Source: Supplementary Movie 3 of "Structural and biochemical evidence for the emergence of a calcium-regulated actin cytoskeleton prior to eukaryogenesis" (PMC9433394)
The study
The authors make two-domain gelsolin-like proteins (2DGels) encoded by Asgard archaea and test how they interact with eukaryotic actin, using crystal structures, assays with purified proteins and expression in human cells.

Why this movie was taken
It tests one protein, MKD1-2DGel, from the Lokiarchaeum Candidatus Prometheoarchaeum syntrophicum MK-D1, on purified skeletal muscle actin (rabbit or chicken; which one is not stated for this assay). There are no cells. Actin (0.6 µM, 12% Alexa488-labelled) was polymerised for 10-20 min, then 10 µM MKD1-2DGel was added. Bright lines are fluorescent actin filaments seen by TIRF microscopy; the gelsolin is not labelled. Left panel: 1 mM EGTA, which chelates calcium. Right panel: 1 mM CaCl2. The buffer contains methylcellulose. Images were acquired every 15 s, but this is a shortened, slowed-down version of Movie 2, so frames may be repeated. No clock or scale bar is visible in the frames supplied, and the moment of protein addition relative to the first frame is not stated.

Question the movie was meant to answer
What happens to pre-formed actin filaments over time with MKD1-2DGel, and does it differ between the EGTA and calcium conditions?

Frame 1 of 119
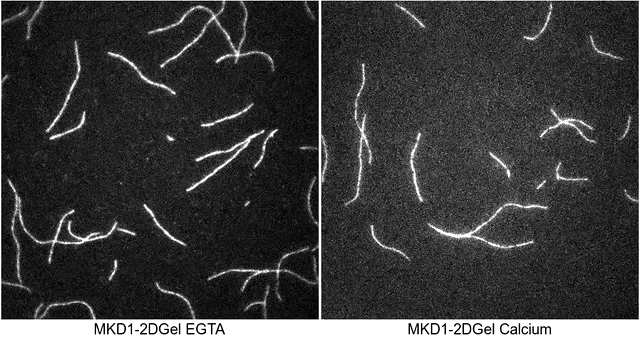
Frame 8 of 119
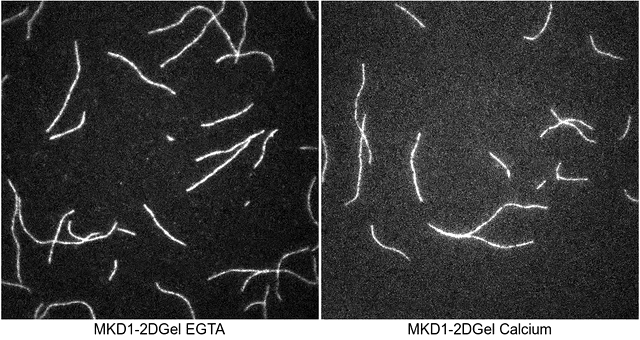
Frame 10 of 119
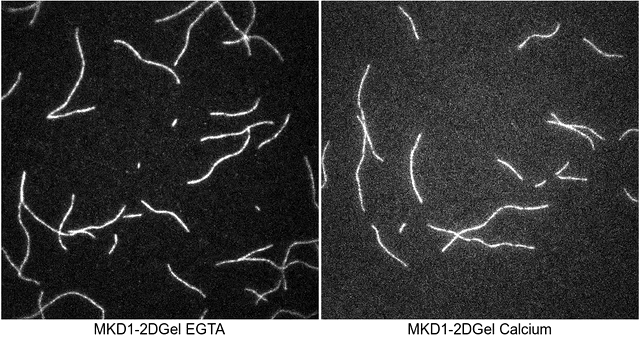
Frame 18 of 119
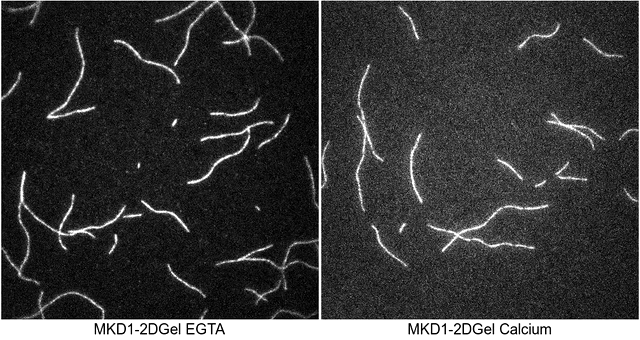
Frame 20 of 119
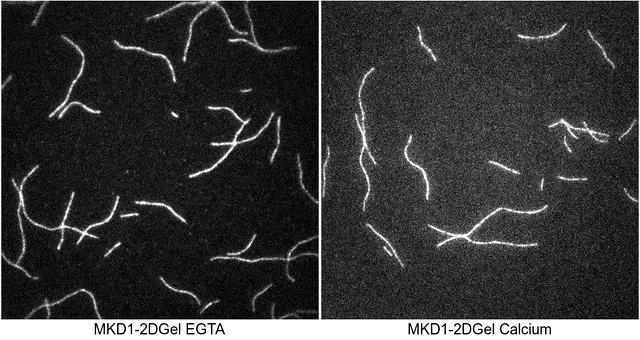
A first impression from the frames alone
Severing in calcium appears to begin on the right and reach the left about one exposure later. The right side already holds several short rods at frame 1, although these could be chance. The first extra pieces appear in the right-hand cluster at frame 20. At frame 40 the upper-right filament, the central-right rods and the right-hand rising arm of the crossing pair are in pieces. The left pair, the isolated curved filament beside it and the left end of the crossing pair are still continuous, and these break up by frame 50. The last specks at frames 80-99 all lie in the left half. This looks like a moving front, not uniform random cutting. A front would come from MKD1-2DGel or calcium arriving by flow or diffusion, so the apparent lag before frame 40 may be delivery time. The severing step itself could then be faster than the field-averaged time course suggests. The notes treat the onset as one time for the whole field. The alternative is chance, given few filaments and different starting lengths.

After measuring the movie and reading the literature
Filament cutting starts earlier on one side
In the one calcium recording available, 8 of 11 actin filaments on the right but 0 of 7 on the left had been cut by 0.75 minutes, with the left following within 15 seconds; uneven mixing of the cutting protein is a likely but untested cause, and chance is not excluded.

What cannot be tested comes first. There is one calcium run with MKD1-2DGel, no replicate, no labelled protein and no stated inlet, so the cause of any side-to-side difference is open. Movie 2 is the same run; Loki2DGel does not dissolve filaments and Heim2DGel was present during assembly.

The timing needs correcting. The 119 frames hold nine distinct exposures before everything is gone, some shown for longer. Fig 5g fixes them at 15 s steps.

Within this field, cutting is earlier on the right. At 0.75 min, 8 of 11 filaments centred on the right are cut and 0 of 7 on the left, by my eye scoring. The left filaments keep their length until then; the longest measures 236, 239, 238 and 243 px. The difference holds when allowing any direction or treating neighbours as patches (p 0.004-0.008), and weakens to 0.01-0.034 if two ambiguous rods are counted against it. In visible length the left trails by about 4-9 s (range 3-11), less than the one exposure claimed, and the lag is largest near the horizontal axis.

Several measurements do not help. Automatic object counts rise on both sides at this step, left 5 to 8 and right 10 to 14. The left additions trace to a merged rod, a newcomer and a shifted centroid, but I sorted them knowing the claim. Fragment lengths at 1 min do not differ significantly by side, p=0.20. Filaments show no net drift, and the background shows no arriving edge.

Uneven arrival of the protein is still the simplest account, at about 50%: it was added to pre-formed filaments, and the left goes from 8 objects to 24 in one step. Calcium arrival is unlikely because the actin had polymerised in calcium. Chance, at about 33%, is a serious rival: one field, about ten independent patches, a pattern picked after viewing. A moving front is not shown.

The paper displays the asymmetry without comment: all four severing arrows at 0.75 min are central to right, and the text says only that severing was quick. The nearest work I opened, a microfluidics review, already says fast solution switching gives a defined time zero. What remains is a caution for this run: its initial lag and whole-field duration should not be read as the protein's intrinsic severing rate.

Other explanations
1. Chance in one field (about 33%). For: pattern chosen after viewing, about 10 independent patches, non-independent neighbours, eye scoring, automatic counts not split at E4, non-significant E5 lengths. Any single field has some axis of largest lag. Against: p 0.004-0.034 under several scorings.
2. Filament state (age, tethering, bends, contacts) differing between sides (about 13%). For: uncontrolled. Against: both bundled and isolated left filaments stay whole at E4, and both kinds are cut on the right.
3. Illumination or detection bias as sole cause (about 4%). For: right side dimmer (0.96 against 1.04; edges 0.76 against 0.90), which can exaggerate late right-hand loss. Against: lag survives correction, and dimness cannot keep left filaments continuous.
4. Repeated frames: rejected as cause; both sides are compared within the same exposure. They only distort displayed durations.

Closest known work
Nearest opened: PMC7109186, a review of microfluidics for single actin filaments. Same: solution switching in under 1 s gives a well-defined time zero for kinetics, which is the issue here. Differs: no gelsolin or across-field lag in the passages read.
PMC7509490 (passages opened): 5 nM gelsolin on pre-formed filaments in a TIRF flow cell, every 10.5 s, scored as covered area over a 66 x 66 um region. Same assay type; no position-dependent onset in the passages read.
PMC7948409 and PMC13553588: seen in search only, not opened. The authors' reference 5, cited for the TIRF method, was not found, so chamber geometry is unchecked.
Left as new: only a possible side-to-side lag in this one run.

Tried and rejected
Display repeats as cause. Illumination or threshold as sole cause. Vertical gradient: none. Left short rod in E2 as an early left cut: parent length unchanged. Signs of delivery: no arriving background edge, no net drift. Fragment length against position at E5: not significant. EGTA panel: no collapse on either side, left 1261 to 1283 px, right 1626 to 1477 px. Loki2DGel and Heim2DGel as replicates: unsuitable; Heim loss was also slightly faster on the right early, unexplained. Searches for spatial gradients or perfusion delay: no direct match.

